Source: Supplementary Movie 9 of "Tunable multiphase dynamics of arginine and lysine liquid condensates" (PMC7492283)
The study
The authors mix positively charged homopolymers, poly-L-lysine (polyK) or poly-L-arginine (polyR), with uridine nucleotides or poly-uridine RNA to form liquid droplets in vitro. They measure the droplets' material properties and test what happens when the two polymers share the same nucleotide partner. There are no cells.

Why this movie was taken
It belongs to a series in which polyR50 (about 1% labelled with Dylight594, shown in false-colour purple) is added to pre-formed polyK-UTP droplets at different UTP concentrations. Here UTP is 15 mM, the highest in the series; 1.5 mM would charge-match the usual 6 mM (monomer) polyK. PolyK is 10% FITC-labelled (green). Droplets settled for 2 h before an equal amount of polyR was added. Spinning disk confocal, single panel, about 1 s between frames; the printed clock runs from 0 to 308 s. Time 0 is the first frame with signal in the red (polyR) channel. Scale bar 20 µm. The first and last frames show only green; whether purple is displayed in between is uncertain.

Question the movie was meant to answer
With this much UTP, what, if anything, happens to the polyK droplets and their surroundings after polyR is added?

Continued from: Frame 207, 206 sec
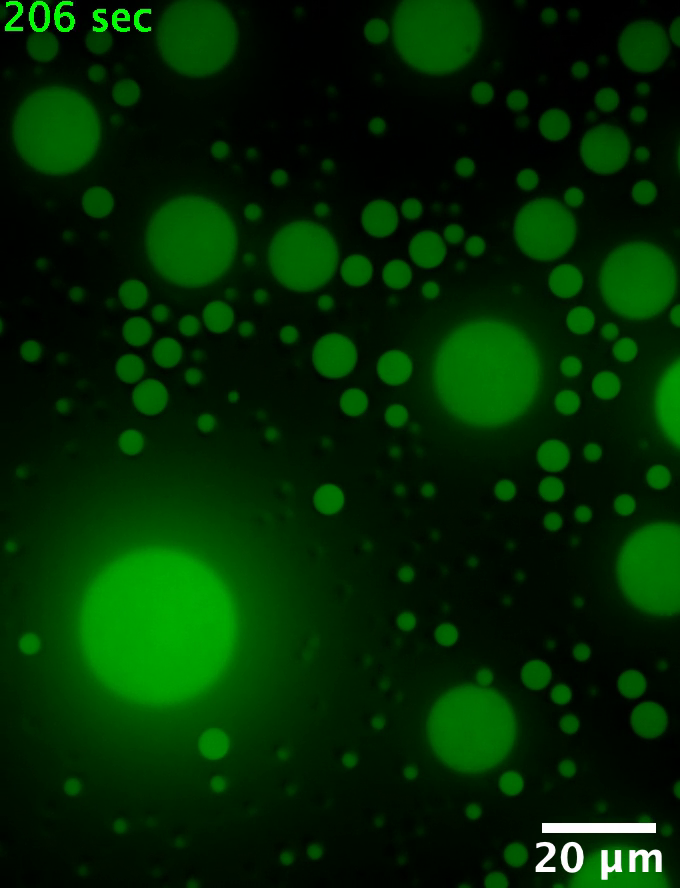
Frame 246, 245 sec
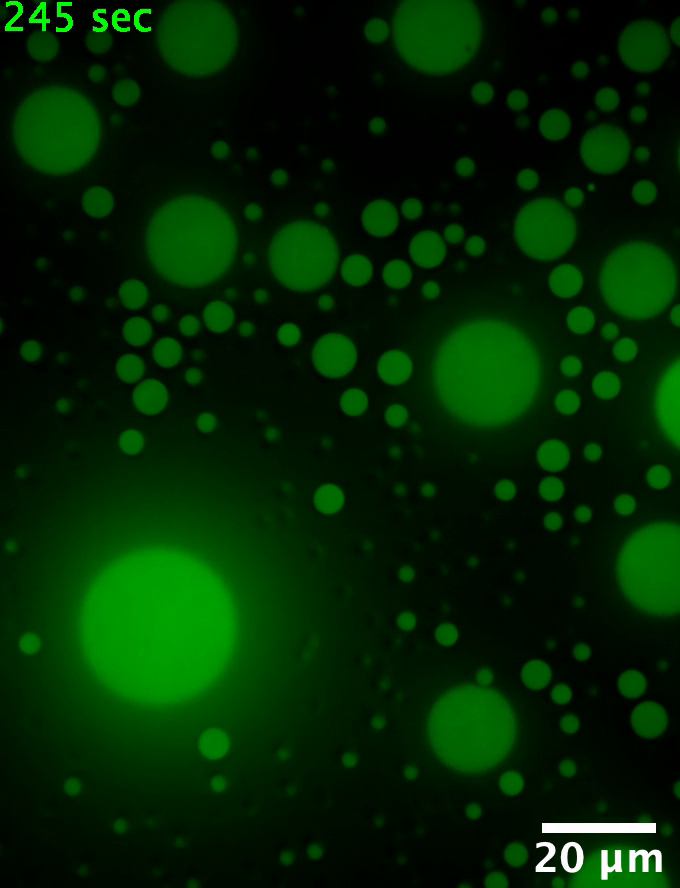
Two mergers show that the polyK-UTP phase still behaves as a liquid about four minutes after polyR was detected. The visitor above the largest droplet drifts down to a settled droplet of about 3.3 µm, sits at its edge on and off from 218 to 223 s and is gone at 224 s. The settled droplet is at once a little wider (3.4 µm) and brighter, and stays so, as expected from taking in so small a volume.

The second merger is clearer. A newcomer about 2.8 µm wide sharpens beside a 3.0 µm settled droplet, up and to the right of the largest droplet, and lies against it until 241 s. At 242 s only one round droplet remains, about 3.9 µm wide, slightly more than adding the two volumes predicts, probably because the taller product is cut nearer its widest part. Rounding within a second implies that surface tension easily overcomes viscosity at this size.

Both newcomers lingered some five seconds before joining. They may have lain at a different height, or a thin film of solution, perhaps with like-charged surfaces coated by excess UTP, may have had to give way first. The remaining settled droplets hold their size, other newcomers stay sparse, and no separate polyR phase is visible, which still fits surplus UTP.

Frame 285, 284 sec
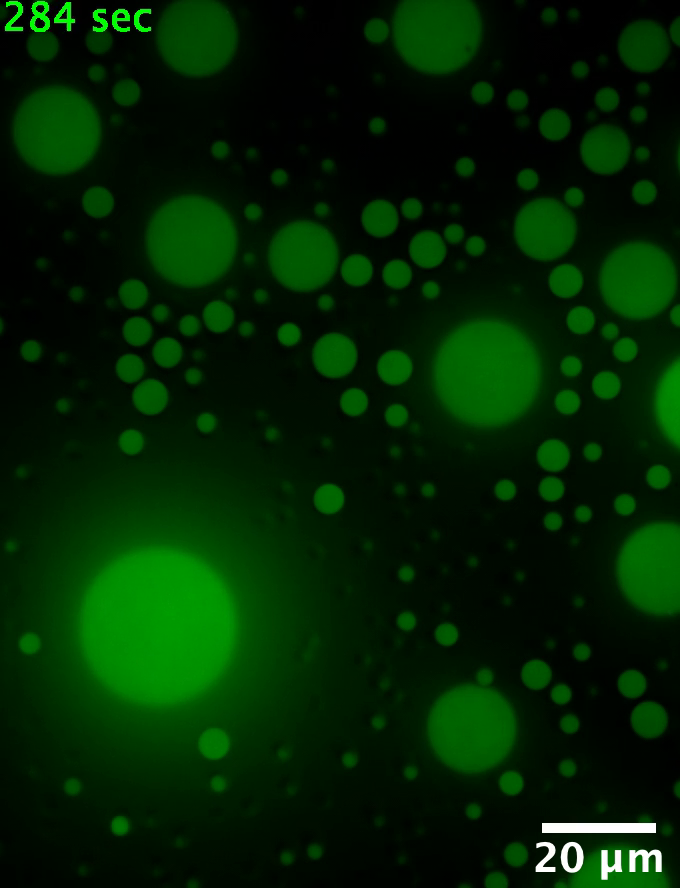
The polyK-UTP droplets remain stable, and another merger shows they are still liquid. A mobile droplet hovers near a faint settled droplet below and to the left of the largest one from about 267 s, lies against it from 278 to 282 s, and is gone at 283 s. The settled droplet, 2.3 µm wide before, is then 3.1 µm wide, which is what adding the 2.6 µm newcomer's volume predicts. It is barely oval at first and rounder a second later, so even this freshly merged liquid relaxes almost at once. Much of its brightening probably comes from standing taller and reaching further into the focal plane, besides any less-bleached polyK it gained.

Another newcomer bobs below the second-largest droplet, brightens at 258 s and then fades to a faint spot that stays put from about 265 s to the end of the interval, so it has probably settled and stuck below the focal plane. A third, left of the fusion site, is bright at 269–271 s and then drifts on as a faint blur.

Mobile droplets are thus still few, and the other settled droplets keep their size. PolyK evidently retains enough UTP to stay condensed, though polyR's location remains unseen.

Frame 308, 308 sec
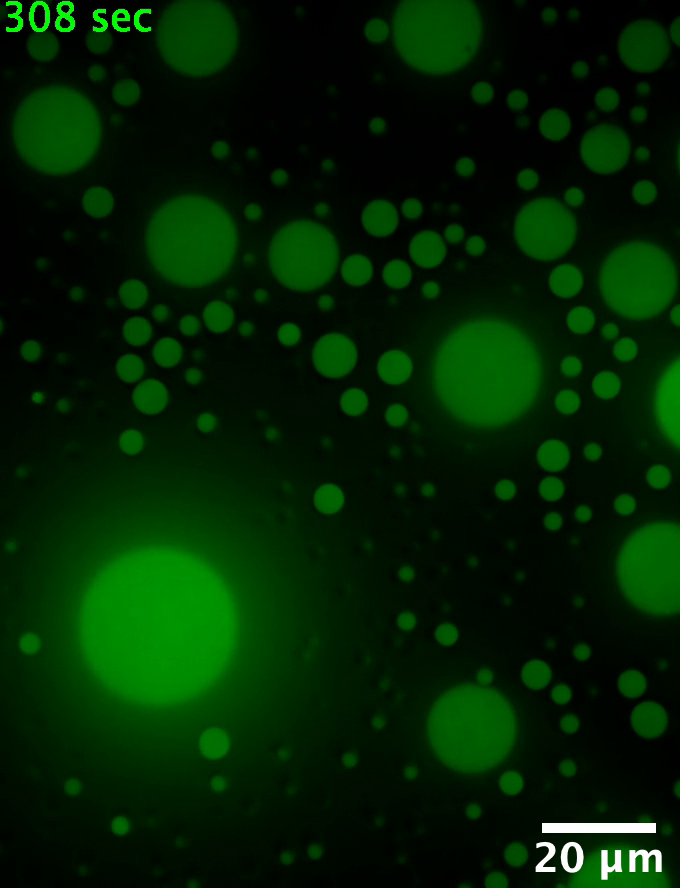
The polyK-UTP droplets end the movie as they have been for most of it: condensed, round and settled, apart from the rare mergers. Those merged droplets stay round, and the settled droplets keep their size and FITC level, so five minutes with polyR brings no visible loss of polyK.

The one clear event is another mobile droplet, up and left of the largest one. It is faint at 292–296 s, bright and about 2.5 µm wide at 299–303 s, then dimmer and smaller by 308 s. Its steps of 1–2 µm between looks fit Brownian motion in a watery solution, and it does not touch its neighbour, so it is probably bobbing through focus rather than growing and dissolving. It outshines even larger settled droplets, which fits less-bleached polyK arriving from outside the illuminated area.

Surplus UTP probably lets polyK keep its partner. With polyR never visible here, the movie cannot show whether it entered these droplets, condensed elsewhere or stayed dissolved.

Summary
PolyK and UTP attract each other and condense into dense liquid droplets, here with about tenfold more UTP than charge balance. Apparent growth and disappearance from 0 to 11 s are best explained by the focal plane rising and falling. They show that the droplets bead up on the surface, the largest reaching about 44 µm across at 6 s. After 11 s the settled droplets barely change, apart from slight widening that fits slow focal drift and a few small droplets shifting. From about 25 s to the end, sparse mobile FITC-bearing droplets of 1–3 µm wander through. Five clearly fuse with settled droplets, at 33, 79, 141, 242 and 283 s, and a sixth very probably at 224 s; each product is round or nearly so within a second. At least four others appear to settle and stick. FITC inside the large droplets declines smoothly, by about a third between 50 and 308 s. This is probably mostly bleaching, as the fraction lost is similar in droplets of different size and the solution does not brighten. There is no widespread dissolution, internal demixing or separate polyR phase.

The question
The movie answers this partly. PolyK droplets survive: large and small ones present at 50 s remain in place, round and similar in size at 308 s. The same addition at less UTP goes very differently. At 1.5, 3 and 4 mM in the companion movies, polyR specks appear inside the polyK droplets within roughly 10 s; nearly all polyK droplets are gone by about 45, 110 and 200 s respectively, and at 3 and 4 mM the solution fills with FITC as polyK is released. None of this happens here, which supports a UTP surplus that spares polyK from losing its partner. In the reverse addition at 15 mM, polyR droplets stay condensed while polyK liquid wraps around them, so this much UTP can keep both polymers condensed as separate, touching phases. What polyR does in this particular field is not shown: no polyR signal appears in any frame, although the lower-UTP movies show it plainly. It may not have reached this plane, may have condensed elsewhere, or may have been too faint as displayed. The absence of an effect is therefore not proof of full exposure.

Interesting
First, the mobile droplets outshine settled neighbours. They could be new polyR-UTP condensates recruiting polyK, but they show no polyR signal and merge evenly with polyK droplets, whereas polyR and polyK stay separate in the reverse experiment. I favour less-bleached polyK stragglers, with moderate confidence. A buffer-only addition, plus two-channel z-stacks through the fluid above, would test this.

Second, mobile droplets fuse and round up within about a second, while close settled neighbours stay apart for five minutes. Some mobile droplets stop and stay put as faint spots, so surface anchoring, rather than resistance to fusion, is the likely reason. I am fairly confident. Yet several pairs sit side by side for about five seconds before joining, perhaps because of a height difference or a thin film held by UTP-charged surfaces. Faster z-stacks, optical-trap fusion at several UTP levels and different coatings would separate these.

Third, FITC falls inside droplets that hold their size. Bleaching is most likely, but a little polyR replacing polyK, or its dye or altered local chemistry quenching FITC, could contribute. I am fairly confident in bleaching, not in its being the whole cause. Compare unexposed regions, unlabelled polyR and no-polyR controls, and measure FITC lifetime.

